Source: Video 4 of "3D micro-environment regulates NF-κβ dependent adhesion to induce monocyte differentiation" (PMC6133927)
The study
The authors culture monocyte-type cells in different chemical and physical surroundings (on glass, under liquid, in gels, with or without chemical inducers such as PMA) and examine how attachment to a surface relates to differentiation.

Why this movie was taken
It is the untreated, 0 h post-seeding member of a set of three on RAW 264.7 cells (mouse macrophage-like line); the others are untreated at 1 h and PMA-treated at 1 h. The cells are on glass, with no inducer. Imaging is reflection interference microscopy (60x water-immersion objective, extra 1.5x magnification), a label-free method. Grey level reports the distance between the lower cell membrane and the glass: regions closer to the glass look darker because of destructive interference. Single panel; the area outside the cells is uniform grey, apparently masked. The printed label gives the condition, not a running clock. 300 frames; frame interval and scale are not stated for the movie.

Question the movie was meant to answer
How is the lower membrane of untreated, newly seeded cells positioned relative to the glass, and does the pattern of dark and bright regions change over time, where and for how long?

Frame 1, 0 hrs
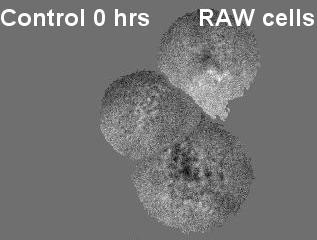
Three RAW 264.7 macrophages have just settled on bare glass and are touching one another, at the stage when a suspended cell begins to become an adherent one. In macrophages generally, first contact is held off by the glycocalyx and by thermal and actin-driven membrane undulations; integrins and other receptors then bind proteins adsorbed to the glass, and actin polymerisation spreads the cell and builds adhesions such as podosomes. Here, with no PMA, the movie asks how far that process goes unprompted, because interference darkens the membrane where it lies close to the glass.

At this moment attachment looks early and uneven. The cells have rounded footprints, though the masked surround would hide any thin lamella beyond them; the uppermost extends a tapered, ragged-edged lobe along its neighbour, and that lobe is bright, so it is probably held away from the glass. The lowest cell has the clearest close contact, a cluster of small dark patches under its middle; the uppermost has one fainter central patch, and the third has mostly intermediate grey with a darker margin on one side. The patches could be nascent adhesions or simply downward undulations; only their persistence will tell. The broad shading across each cell may reflect membrane tilt or uneven illumination.

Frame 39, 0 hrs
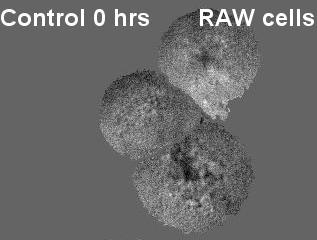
The lowest macrophage holds its main close contact in place while the membrane around it keeps moving. Its central dark cluster stays at the same site throughout and by now reads as a more continuous oblique band, whereas the small patches beside and below it shift and change shape. That persistence weakens the idea that the whole cluster is a passing undulation. Probably receptors bound to adsorbed protein pin this core while thermal and actin-driven fluctuations move the looser membrane around it, though a stable low point of the cell body without bonds would look similar.

The uppermost cell's single central patch also endures, still small, while bright spots in its lobe come and go, as expected of unanchored membrane. The third cell's central bright grains become less distinct, without a clear dark contact forming. A dark spot where the three cells meet is only intermittent. The outlines do not move at all, as expected of a fixed mask, so spreading at the cell edges cannot be judged from them.

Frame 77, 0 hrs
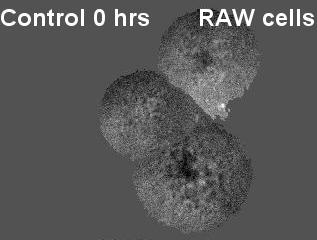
The lowest macrophage keeps its close contact about the same size but begins to shift where the membrane touches down. The dark core stays in place and looks more compact, yet its upper edge facing the third cell gradually lifts while membrane on the opposite side of the upper core, previously raised, slowly sinks. A spot just below the core rises and stays raised. These are gradual one-way changes lasting tens of frames, unlike the quicker mottling around them, so contact is probably being exchanged between neighbouring weak or low-lying sites. Slow actin remodelling or a slight tilt of the cell body could do this.

Where the three cells meet, the membrane is dark for long stretches and only briefly bright, as it is now, so something there moves up and down rather than adhering steadily. The uppermost cell's lobe tip also fluctuates: its spot brightens, turns darker than its surroundings, then brightens for a long spell, which suggests vertical movement of a small fold or granule. That cell's central contact persists. In the third cell a bright grain holds one place for about twenty frames and fades, and no stable contact forms. The overall darkening includes the masked background, so it does not show the cells settling closer.

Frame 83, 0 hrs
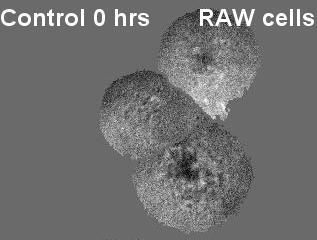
The lowest macrophage still holds the same close contact, neither releasing it nor spreading it outward. Its dark core keeps its site while its edges are remodelled, with flanking patches joining and separating and bright membrane now bordering its upper end. A bright spot just beside the core lasts through most of the interval, so membrane can stay raised right next to a contact. This suggests that attachment remains local, probably a few bonded or low-lying sites that do not zip up the neighbouring membrane. Persistence alone does not show mature adhesions.

The uppermost cell's lobe stays mobile: its bright tip fades, returns strongly, then appears as two spots, consistent with a small ruffle or free membrane flutter. Its central contact endures without growing. The third cell shows only changing fine grain and still no lasting dark contact. A thin dark line at its border with the lowest cell is too brief to call adhesion. The general brightening includes the background, so it does not mean the cells have lifted.

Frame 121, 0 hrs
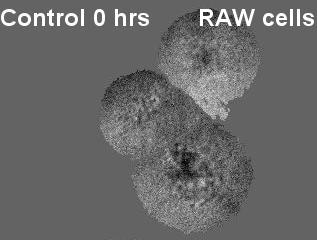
The lowest macrophage enlarges its close contact and holds the gain through this interval. Membrane on the side of the upper core away from the third cell, which had been sinking, is now fully dark and stays so, and the upper core itself darkens, so the contact becomes a steady spine with short side arms, occupying roughly 15 to 20 per cent more area than at the start. Neighbouring membrane has therefore been brought down beside the earlier sites and kept there. Receptor binding spreading to adjacent membrane could do this, as could a slight settling or tilt of the cell body. A bright spot just below the core lasts throughout, so raised membrane still borders the contact, whereas a bright patch nearer the cell's free edge appears and fades. A darker patch near its outer margin is a standing feature that does not change.

The third cell's grain is less random than I suggested: bright spots recur on the side facing the uppermost cell, probably raised membrane folds, though reflective granules could contribute. At the other end of the grains a narrow dark streak forms and is held, fainter than the neighbour's core but its first sustained low site. The uppermost cell's lobe tip flares several times, turning dim or dark between. The three-cell junction is mostly dark with brief bright spells. That cell's small central contact persists.

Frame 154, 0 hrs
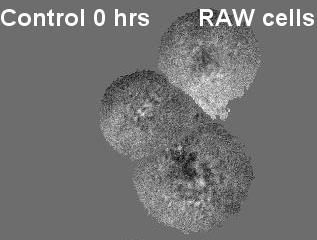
The lowest macrophage keeps its main contact but gives back the recent gain. The core's dark side arm toward the cell's left flank endures through most of the interval and then fades, and the whole core lightens somewhat, leaving a narrower, curved spine. Membrane there has probably lifted from the glass, but the newer arm on the side away from the third cell stays down, so not everything that came down was passing undulation. The raised spot just below the spine persists. The darker patch near the outer margin is unchanged, so it is either a standing low region or fixed shading rather than a new adhesion.

At the junction, on the third cell's side, a dark dot holds for more than ten frames, turns bright for several while the uppermost cell's lobe tip also brightens, and then becomes dark again. Such reversal at one site suggests a membrane patch or granule moving up and down through the interference zone; the overlap with the lobe tip may be coincidence. The third cell's bright grains gather into a central cluster, while the small dark streak beside them stays. The uppermost cell's central contact persists, softer-edged.

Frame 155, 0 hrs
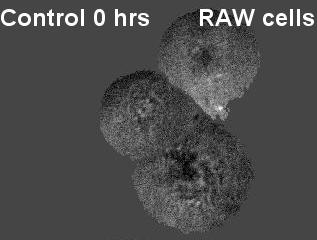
The uppermost macrophage raises a compact, very bright feature at the base of its ragged lobe tip, and it does so within a single frame, which is the only clear change in the system. A small ruffle or fold lifting off the glass would do this, though a reflective granule moving into a bright interference zone could too. Farther up the same lobe, the other recurrent site stays darker than its surroundings, so the two sites need not move together.

The lowest macrophage keeps its main contact unchanged. Its core looks broader and the raised spot below it weaker only because the grey scale is compressed to fit the bright tip; the masked background darkens equally, and the core's area and depth relative to the rest of the cell are the same. The cells have therefore not settled closer.

The uppermost cell's central contact persists, and the third cell keeps its bright grains and the small dark streak beside them without a visible change. A dark spot at the three-cell junction is present at both times, but given its history it may not last.

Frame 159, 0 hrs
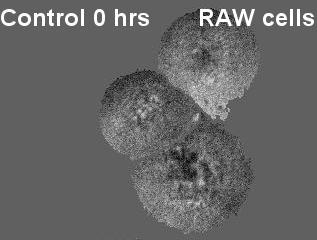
The uppermost macrophage's bright fold at the lobe tip lasts only three frames and then disappears within one, more like a collapsing ruffle than a fixed granule, though a granule moving out of the interference zone remains possible. At the three-cell junction, the dark spot gives way to a bright one that dims and returns after the lobe fold has gone, which weakens the idea of one shared ruffle.

The lowest macrophage keeps its close contact without change in extent: the forked upper end and the spine below show clearly again once the tip signal is gone. The raised spot just below the spine is still there, and a bright strip begins to extend from it along the core's side away from the third cell. Membrane right beside the contact is therefore being lifted while the contact itself holds, as expected if a few bonded or lowest-lying sites do not pull their neighbours down.

The third cell's bright grains form an oblique cluster, with the small dark streak still beside it. The general brightening includes the background, so it does not show the cells lifting.

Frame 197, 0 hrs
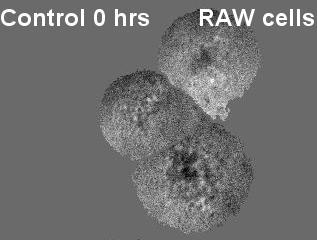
The lowest macrophage still holds its main contact, and its held part narrows toward its lower end before partly recovering. The fork at the top of the dark core blurs, partly re-forms and finally weakens in its arm nearest the third cell, while the compact lower patch stays darkest. This again puts the steadiest bonded or low-lying sites in the lower spine, with looser membrane above. A raised strip stands along the core's side away from the third cell for most of the interval and then sinks; the raised spot at its lower end persists, though weaker at the close.

The uppermost cell's lobe brightens at two sites, first together, then singly at one and the other, before the tip dims and the site farther up turns darker than its surroundings. Alternation suggests small ruffles or flutter at preferred places along the lobe, but reversal from bright to dark fits granules bobbing through the interference zone equally well.

The bright junction spot vanishes early, and a dark dot that follows lasts only a few frames. The third cell's bright grains scatter, regroup and scatter again, but the small dark streak beside them is held through most of the interval, so it keeps one faint low site. A rounded raised patch begins to show next to the grains near the end. The uppermost cell's central contact endures.

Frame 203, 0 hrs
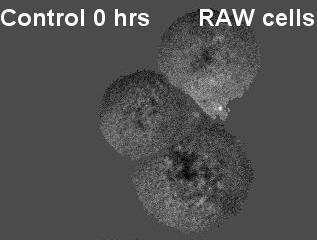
The uppermost macrophage raises a feature again at the base of its ragged lobe tip, while the other recurrent site farther up the lobe stays darker than its surroundings. The tip signal builds over several frames into a compact bright point, rather than flashing once. Its return to the site used earlier suggests a preferred place for small actin-driven ruffles or folds, although a tethered granule moving through the interference zone fits equally well. A fainter spot also becomes distinct near the three-cell junction at the end, too late to judge whether the two are linked.

The lowest macrophage keeps its close contact: membrane above the lower spine comes down again, on the arm nearest the third cell especially, making the core more continuous. This reverses the recent narrowing, so that was probably fluctuation rather than progressive detachment. The uppermost cell's central contact persists. The third cell keeps its narrow dark streak, and the rounded raised patch beside it is now a settled feature, with a dark rim along one edge. The streak looks fainter at the end, and the field dimmer, because the grey scale adjusts to the bright tip; the background darkens too.

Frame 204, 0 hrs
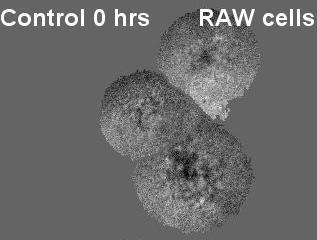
The uppermost macrophage has lost the compact raised feature at its lobe tip within one frame, and the faint spot near the three-cell junction is gone too, so neither marks lasting membrane structure. A small ruffle or fold flattening back would do this, as would a granule leaving the interference zone; their joint loss could be coincidence. The background brightens as the tip spot goes, which supports my view that the display rescales to it.

The lowest macrophage keeps its close contact unchanged. Its dark core reads more sharply as two short arms above the steady lower spine, but its extent and depth relative to the rest of the cell are the same, so this is regained contrast rather than membrane lifting. The raised spot on its flank toward the third cell endures.

The third cell's thin dark streak beside its bright central grains also stands out again at its former place. Its persistence suggests a small site held somewhat lower than its surroundings, though it stays much fainter than the neighbour's core and need not be an adhesion. The uppermost cell's small central contact persists.

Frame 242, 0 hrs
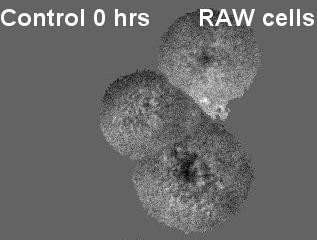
The lowest macrophage keeps its main contact, darkens its centre and trims it on the side facing the third cell. The two dark arms stay recognisable for most of the interval, then the one nearest the third cell shrinks, while the middle of the core reaches its darkest so far. On that same flank the raised membrane climbs to its brightest about halfway and only partly comes down. The cell is probably concentrating contact into fewer bonded or low-lying sites, or tilting slightly away from its neighbour, rather than detaching. The mottling below the core also softens, so the dips there did not mature into contacts.

The third cell's dark streak is held until about halfway and then becomes indistinct, so it was a lasting low site but not a permanent one. The rounded raised patch beside it stays throughout, and small dark dots among the bright grains keep changing place.

The uppermost cell's lobe tip brightens, dims, brightens again as a compact point, then gives way to a spot farther up the lobe. Recurrence at these sites fits local ruffling or moving granules equally well. That cell's central contact persists but looks smaller. A bright spot on the third cell's side of the junction appears weakly at first and returns clearly later on before fading.

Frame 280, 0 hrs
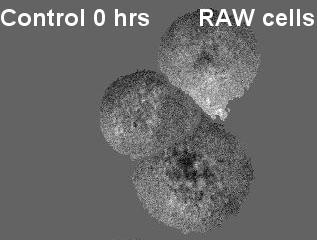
The lowest macrophage keeps its central contact but shifts where the membrane sits closest to the glass. The two arms re-form above the spine, then their gap fills in, and the darkest patch is now at the upper end, while the lower spine has broken into smaller patches with brighter membrane between them. On the flank toward the third cell, membrane that had stood raised for a long time drops within about ten frames and remains low. This weakens my earlier view that the lower spine is the fixed anchor: the cell probably has several weak or low-lying sites in one region, and close contact is redistributed among them without net spreading. Membrane fluctuation or a slight tilt of the cell body toward its neighbour could do this without new bonds.

The third cell develops a small dark dot among its bright grains that holds its place late in the interval, a possible local touchdown but too recent to call adhesion, and keeps its rounded raised patch. The uppermost cell's central contact becomes fainter and more diffuse, probably lifting slightly. Its lobe tip brightens again, now nearer the free edge of the lobe than before, as the spot farther up weakens. The three-cell junction alternates dark and bright, still without stable attachment.

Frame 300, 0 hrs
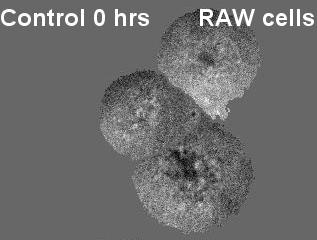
The lowest macrophage ends the movie with its close contact in the same central region and no clear net spreading. The broken lower spine rejoins the upper patch into an oblique dark band, and a bright spot stands out beside it on the side away from the third cell. The recent upward shift was therefore probably a fluctuation among several weak or low-lying sites, not detachment of the lower ones. The flank toward the third cell, however, stays down, so that membrane has not simply bounced back.

On the third cell's side of the junction, one small site turns bright several times and becomes a dark dot at the end. Such contrast reversal suggests a membrane patch or granule moving vertically through the interference zone, rather than an adhesion. The dark dot among that cell's grains is lost midway, so it was no lasting touchdown.

The uppermost cell's central contact becomes more compact again, without clearly deepening, while its lobe tip brightens twice and dims. Over the recorded period, these untreated cells keep local contacts amid mobile membrane, but persistence alone cannot prove bonding, and the fixed mask hides any spreading at the edges.

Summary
RAW 264.7 macrophages settling on glass must overcome the glycocalyx and membrane undulations before receptors can bind adsorbed protein. In other work, actin then spreads the cell and strengthens adhesion. In this movie, labelled 0 h with no running clock, three touching cells hold limited close contacts without net growth.

The lowest macrophage keeps a dark central region throughout, about an eighth of its underside. About half of the dark area stays dark in at least nine frames of ten; the rest is exchanged. Membrane on the core's side away from the third cell sinks over roughly frames 45 to 95 and stays down to the end, while the edge facing the third cell lifts, and a flank on that side drops near frame 270 and stays low. So several weakly bonded or low-lying sites probably share the contact, and the cell redistributes it slowly. The uppermost cell keeps a smaller central contact. The third cell holds one faint dark streak for about 120 frames, then loses it. Faster flicker occurs at two places on the uppermost cell's lobe and beside the three-cell junction. In other adherent cells such basal fluctuations are mainly thermal with a weak active part [PMC10787898]; this movie cannot separate the two.

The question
The movie answers this partly. The lower membrane is uneven: it is probably closest to the glass under the middle of the lowest cell, less so under the uppermost, and only faintly and for a time under the third cell's grains. The third cell's margin is also steadily dark, but tilt or uneven illumination could cause that. The two central contacts last all 300 frames; their edges change over tens of frames, and the lobe and junction spots usually over a few to about twenty. The dark fraction of each cell shows no sustained rise, whereas in the untreated 1 h companion movie a similarly placed cell has a sharply bounded dark region of about a third of its underside, so contact growth probably comes later. Whether those are the same cells is not stated. Durations in seconds, absolute heights and true bonding cannot be read. The grey scale is restretched in each frame and the mask is fixed, so overall brightness and outlines say nothing about settling or spreading.

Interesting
1. Close contact is slowly exchanged between neighbouring sites rather than enlarged. Weak bonds may break and form next to each other, or the cell body may tilt. I am confident of the pattern, not its cause. Testing: dual-wavelength interference for height, with labelled integrin or paxillin and integrin blocking.

2. The spot beside the three-cell junction reverses between bright and dark more than twenty times, and its site moves from the lowest cell's side to the third cell's side near frame 125. A membrane patch or granule may move vertically, though separate structures could use neighbouring sites. Confidence is high for the reversals, low for mechanism. Testing: a membrane dye in TIRF alongside a granule marker such as LysoTracker.

3. The uppermost cell's lobe has two flickering sites that also turn darker than their surroundings, and the one at the tip wanders about a tenth of a cell diameter toward the ragged edge. They do not flicker in step with each other or with the junction. This could be local ruffling, perhaps influenced by the neighbour, or tethered granules. Confidence is high for recurrence and drift, low for cause. Testing: LifeAct imaging, Arp2/3 inhibition with CK-666, and comparison with isolated cells.

